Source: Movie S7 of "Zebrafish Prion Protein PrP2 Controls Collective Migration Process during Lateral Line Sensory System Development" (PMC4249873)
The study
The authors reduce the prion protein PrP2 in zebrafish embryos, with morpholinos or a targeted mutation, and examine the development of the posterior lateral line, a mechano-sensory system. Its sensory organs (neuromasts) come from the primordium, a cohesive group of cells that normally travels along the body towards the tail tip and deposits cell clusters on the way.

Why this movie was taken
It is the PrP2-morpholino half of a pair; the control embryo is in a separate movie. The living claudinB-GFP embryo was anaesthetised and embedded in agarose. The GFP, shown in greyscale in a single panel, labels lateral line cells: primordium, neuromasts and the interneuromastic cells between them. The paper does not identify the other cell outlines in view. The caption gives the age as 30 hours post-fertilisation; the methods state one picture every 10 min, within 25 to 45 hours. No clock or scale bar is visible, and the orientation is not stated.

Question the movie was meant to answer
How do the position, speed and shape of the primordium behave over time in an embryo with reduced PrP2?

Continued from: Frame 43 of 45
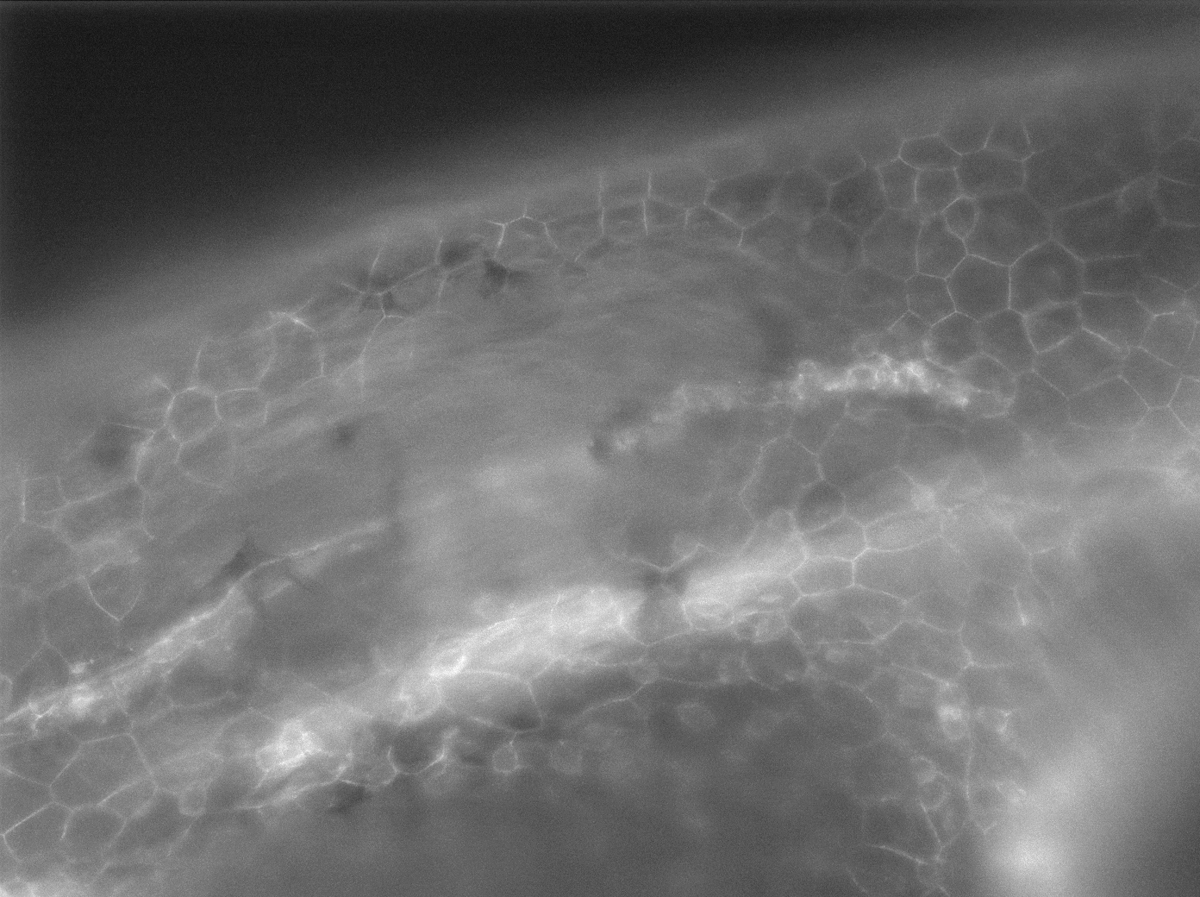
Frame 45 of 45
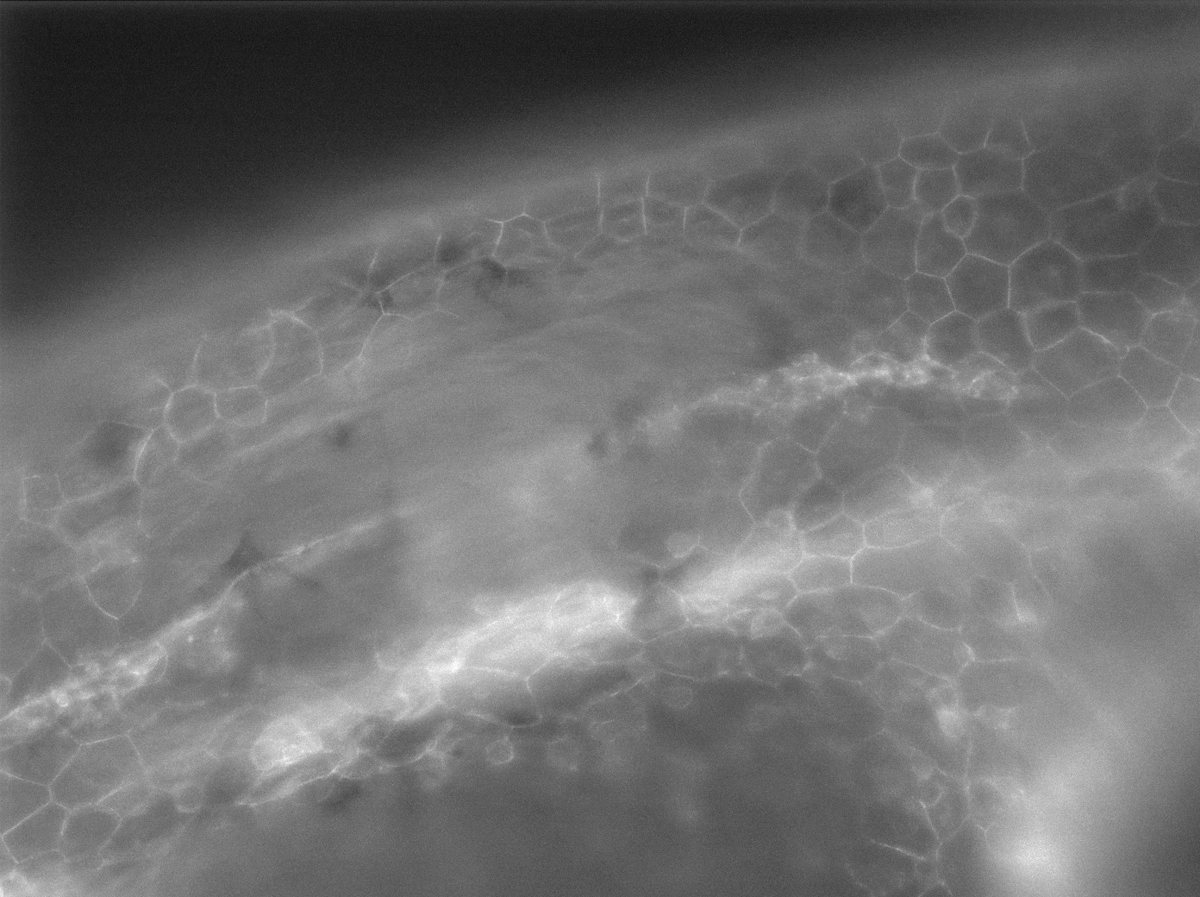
The head ends the movie still joined and still led from the front, but its cells are strung out rather than packed. Over these two frames its tip gains only a small fraction of a skin-cell width. Such a brief slowing fits the earlier bursts and does not show an arrest. The wedge flattens, and small claudinB-GFP-outlined cells now occupy the previously faint tip, linked to the bulk by a narrow stretch; leaders are probably pulling ahead of less coordinated followers. Behind them, the blurred trail toward the pigment looks more continuous, supporting a bridge.

Along the older cord, small cells loosen into a beaded group, and a speck beside it brightens, then fades. Shed cells may be rearranging or shedding fragments, though a focus shift is possible.

No rosette is evident now, and no separate neuromast has formed in view; the brief rosette-like focus of the first hours has had no visible successor. The paired control, by contrast, forms two distinct rosettes while remaining one compact group. Directional migration thus survives in this embryo with reduced PrP2, while compactness and organised deposition appear impaired.

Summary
The primordium crawls under the skin as an adherent epithelium. In other work, leaders follow Cxcl12a, trailing cells also move actively toward FGF made by the leaders (PMC5393887), and FGF-dependent rosettes at the rear become deposited neuromasts. At 10 minutes per frame, the movie covers about 7.3 hours. In this PrP2 morphant, the primordium begins as a compact mass with a narrow trailing strand. During the first 2 hours (frames 1–13) it changes shape more than it advances; membranes briefly converge on one rosette-like focus (frames 5–8) that does not last, and the strand tightens into a cord. From 2 to 4 hours (frames 13–25) the front moves off faster, leaving a ragged trail of lagging cells. Between 4 and 5 hours (frames 26–31) the leaders fork beside pigment and slow, then rejoin. By 6 hours (frame 37) a small, compact head is nearly detached from a faint trail. By the end (frame 45) that head has thinned into a ragged chain. No lasting rosette or separate neuromast appears. Traction and guidance therefore persist, while the contacts between cells, or the active following by trailing cells, probably weaken.

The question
The movie answers this partly.

- Position: the front advances in one general direction throughout, by roughly ten skin-cell widths in total (frames 1–45). It does not stop permanently in view.
- Speed: progress is slow until frame 13, about 0.6 skin-cell widths per hour. It is about three times faster in frames 13–25, then about twice the starting pace, with slowing near frames 26–35 and at the end.
- Shape: this is the clearest result. A compact mass (frame 1) becomes a head with a long trail (frame 25), a small head with a thin link (frame 37), then a loose chain (frame 45). The compact front group loses more than half its area by frame 31.

The paired control stays a smooth, elongated group for 3 hours, forms two distinct rosettes and begins to narrow between them. If magnification and frame interval match, the morphant's front covers about half the control's distance over its first 3 hours, yet nearly matches the control's average pace in frames 13–25. With one embryo of each, I cannot say that PrP2 loss caused these differences.

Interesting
1. Speed rises as the mass elongates. Advance quickens after frame 13, when cells begin to trail. Rear attachment may have held the front back; recovery after mounting could look the same, and the control also starts slowly, but for only about half an hour. I am fairly sure of the change, unsure of the cause. Laser-cutting the cord early, with cell tracking and mounted controls, would test it.

2. The trail and final chain look beaded, with bright specks (frames 25, 45). Cells may be fragmenting or dying as contacts fail, or blebbing alive, as primordium cells do elsewhere when they lose contact with the skin (PMC7688310). Morpholino toxicity or light damage could contribute; another group could not rescue prp2-morpholino defects with prp2 mRNA (PMC3517466). I have low to moderate confidence. Live caspase or annexin reporters, p53 co-knockdown, and above all PrP2 mutants filmed the same way would separate these.

3. The front forks beside pigment and then rejoins (frames 25–33). Leaders may compete when coupling is weak, or the pigment cell may be an obstacle. I am fairly sure of the fork, unsure of the cause. Imaging pigment-free mutant embryos with a Cxcl12a reporter and mosaic-labelled leaders would test this.

